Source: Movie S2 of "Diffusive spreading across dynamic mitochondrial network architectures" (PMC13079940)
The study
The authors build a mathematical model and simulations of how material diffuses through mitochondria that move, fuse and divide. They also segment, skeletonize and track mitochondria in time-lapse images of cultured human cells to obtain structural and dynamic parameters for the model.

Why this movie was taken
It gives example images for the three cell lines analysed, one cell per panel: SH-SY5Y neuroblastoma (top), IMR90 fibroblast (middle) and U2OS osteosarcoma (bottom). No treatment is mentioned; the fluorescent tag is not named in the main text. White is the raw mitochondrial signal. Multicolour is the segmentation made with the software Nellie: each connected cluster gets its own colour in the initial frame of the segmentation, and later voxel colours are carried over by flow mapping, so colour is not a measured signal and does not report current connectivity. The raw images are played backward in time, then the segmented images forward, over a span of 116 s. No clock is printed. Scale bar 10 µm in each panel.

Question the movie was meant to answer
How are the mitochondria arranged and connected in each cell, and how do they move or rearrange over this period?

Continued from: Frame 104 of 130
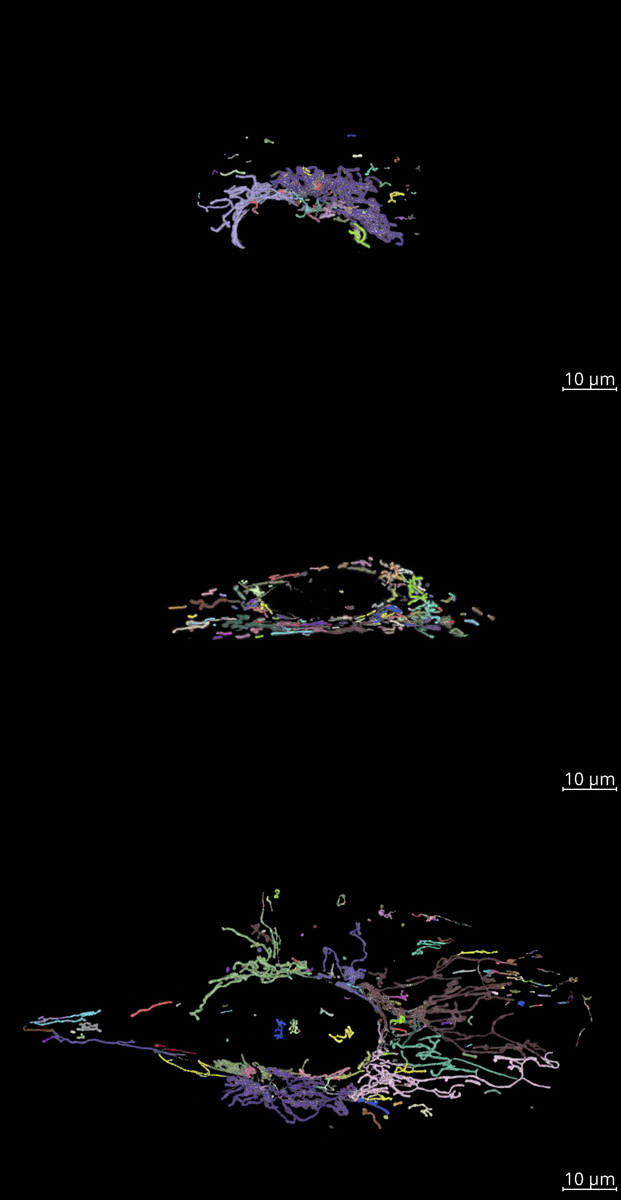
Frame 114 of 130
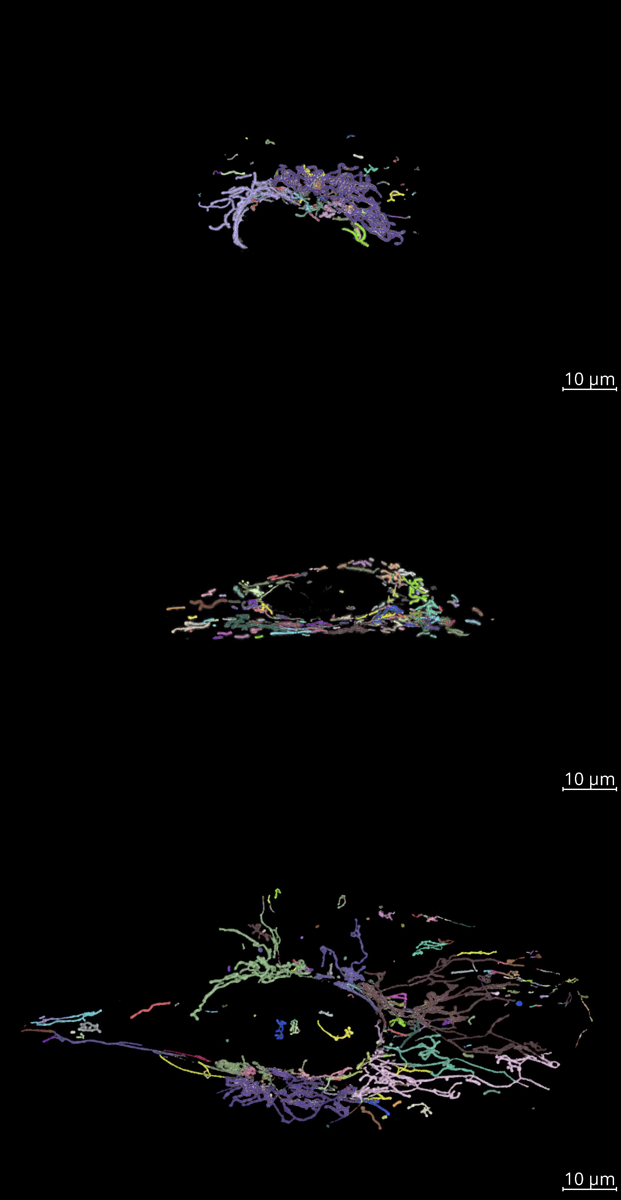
A small U2OS rod now makes the longest journey of the recording: from the base of the narrow extension it runs about 8–9 µm toward the perinuclear mass, most of it at about 0.5 µm/s. Directed runs of at least 5 µm above 0.15 µm/s are typical of microtubule transport in fibroblasts [PMC5793800], and the nuclear direction makes dynein likely. It follows the route of the thin tubule that grew just before, so both probably use the same microtubules.

Within the nuclear outline, a mitochondrion pulls out a thin tail of about 4 µm in roughly 9 s, fastest near 0.7 µm/s, while a spur on its body is drawn in. It then starts to withdraw, by about 1 µm. A burst of kinesin pulling against membrane tension fits this better than swelling or drift. The raw view showed the same event in reverse, so its direction is confirmed, though not by independent data.

In the lower fan, the neighbouring tubule's tip passes the base of the tail and grows more than 2 µm beyond it, making an X; passing over or under fits, though fusion at the crossing is not excluded. The fan's side branch shortens and the small ring stays closed.

In the IMR90 fibroblast, the separated piece fades from view and a second short rod slides past the outermost one. The SH-SY5Y cap barely rearranges.

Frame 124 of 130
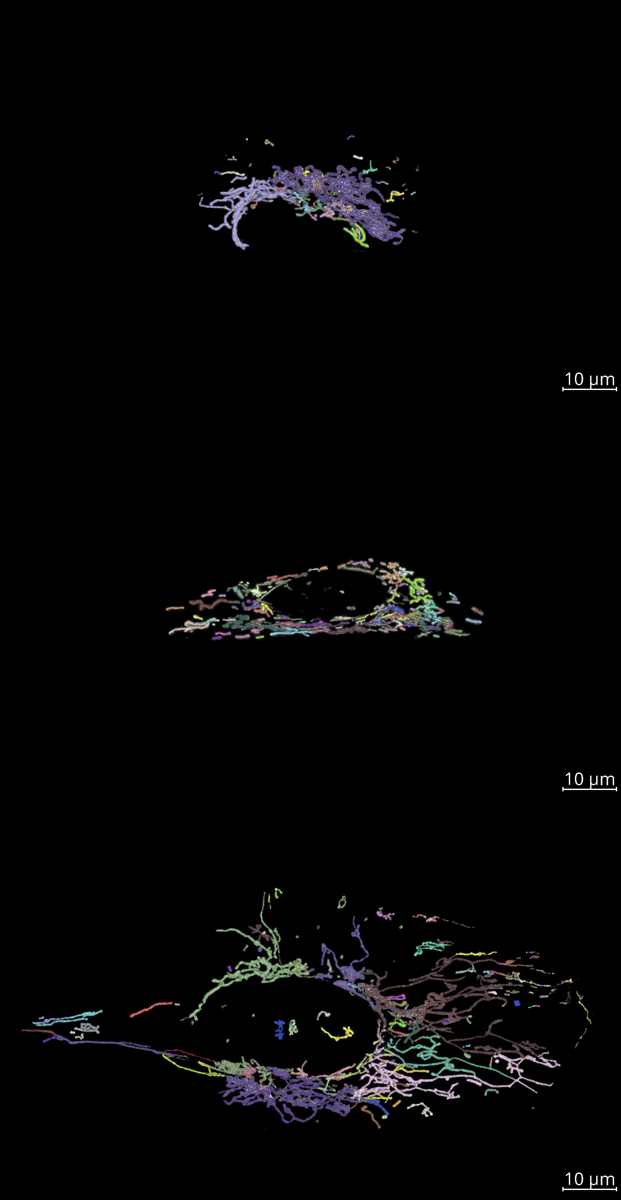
The thin tail within the U2OS nuclear outline withdraws by a further 1–1.5 µm, as if the motor pull has eased and membrane tension, or dynein, draws it back. Its small neighbour bends from a straight rod into a hook without visibly joining it, so nothing shows a transferred segment.

At the base of the narrow extension, the bowed tubule's end is still on the bundle more than 70 s after it arrived, so this contact is lasting and fusion becomes more plausible, although only content mixing would show it. The thin tubule that grew from the same place now reaches the perinuclear mass, which could give a second route into it. In the lower fan, the crossing tubule keeps growing in the same direction, to about 3.6 µm beyond the junction, as expected if a motor follows one microtubule past the obstacle.

Under the arch above the nucleus, a spur of about 2 µm comes free from its base early in the interval and stays separate. DRP1-driven fission could do this, but a neck that dims would look similar.

The small ring stays closed. The IMR90 rods shift by less than about 1 µm, and the SH-SY5Y cap holds its arrangement.

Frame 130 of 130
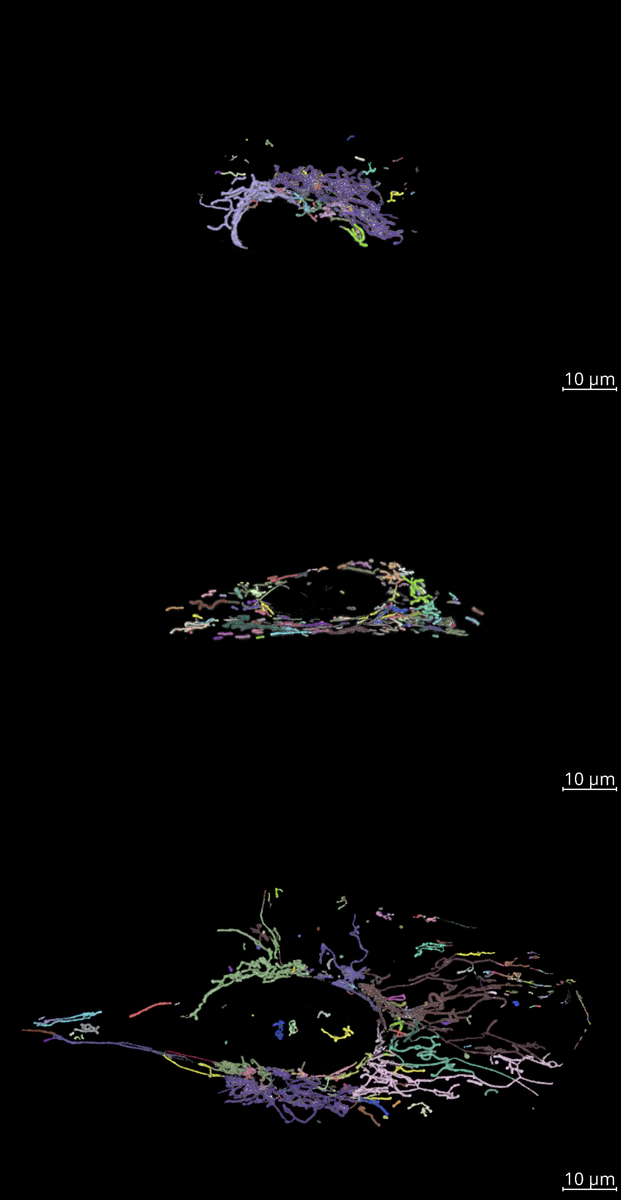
The small U2OS mitochondrion beyond the nucleus reopens from a ring into a hook in this final stretch of roughly 14 s, about midway through it. The forward view thus confirms the opening read in reverse at the start. Its ends had stayed together for about 65 s. Fusion followed by fission within tens of seconds has been seen in HeLa cells [PMC3359327], so brief self-fusion is possible, but so is a held contact; only a marker of content mixing could separate them.

In the fan, a thin branch whose tip had reached the tubule below lets go and shrinks from about 3 to 1.5 µm, so that contact was short-lived. The older side branch keeps shortening, to about 3 µm. In the lower fan, the crossing tubule advances by nearly another micrometre, while the nuclear-outline tail holds still.

The SH-SY5Y cap and IMR90 rods hold their arrangement. If the initial segmentation is right, contents over the 116 s probably spread mainly by diffusion through existing clusters in the SH-SY5Y and U2OS cells, whereas the IMR90 fibroblast's separate rods would depend more on transport and fusion.

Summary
Mitochondrial tubules carry diffusing contents, while motors, fusion and fission (known from other work) change which tubules can exchange them. Here all three cells kept their overall arrangement for 116 s, and change came from free ends, side branches and single travelling rods. Each half of the movie first holds a still image, then shows the 116 s at about 2.3 s per frame; the two halves agree event by event.

In the U2OS cell, a lower-fan stub grew to about 4.5 µm within 21 s, probably pulled by kinesin. At about 28 s, a tubule end at the base of the narrow extension met the neighbouring bundle and stayed; a thin tubule then grew from there to the perinuclear mass. A small hook closed into a ring at about 40–45 s and reopened at about 110 s. Between 65 and 81 s, a mitochondrion within the nuclear outline extended and began to withdraw a 4 µm tail, and a small rod ran 8–9 µm toward the nucleus. From 65 s, another lower-fan tubule grew past a junction, to more than 4 µm beyond it.

The SH-SY5Y cap hardly changed. In the IMR90 fibroblast most rods stayed within about 1 µm, but short rods moved past the outermost one toward the cell end and then faded from view.

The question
Partly answered. Arrangement is clear: a one-sided SH-SY5Y cap, aligned short IMR90 rods, and a U2OS perinuclear mass with a long fan (frame 1). Initial connectivity is estimated at frame 66: a few large clusters in SH-SY5Y, many small ones in IMR90, and several large sectors plus fragments in U2OS. Overlap and dim necks limit this estimate. Local movement is clear in U2OS (frames 83–130; reversed in 65–18) and at one end of the IMR90 cell (frames 83–112). Fusion and fission are not resolved, because touching and crossing look alike and carried-over labels do not update connectivity. One cell per line cannot establish differences between lines.

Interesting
1. A U2OS tubule end met the bundle and stayed for nearly 90 s, a thin tubule grew from there toward the nucleus, and a separate rod then ran along the same route (frames 91–118). I am confident of the movements, moderately of a shared microtubule track and dynein, not of fusion. Imaging microtubules with mitochondria, inhibiting dynein acutely, and photoactivating a matrix marker in the bowed tubule would test these.

2. The ring closed and reopened (frames 97–130). This could be a held contact, or self-fusion followed by fission, which would shorten internal paths without mixing contents with the network. I am confident of the shape change, not of fusion. Matrix photoactivation across the closure with bleaching, super-resolution imaging and labelled DRP1 would help.

3. IMR90 rods met, overlapped and separated at the outermost rod twice (frames 83–101 and 104–112). Either they slid past each other on one track, or they fused briefly and divided, which would let separate rods exchange contents. Confidence in the movement is good, but identity through the overlap is inferred. Photoactivating one rod before it meets the other would separate these.

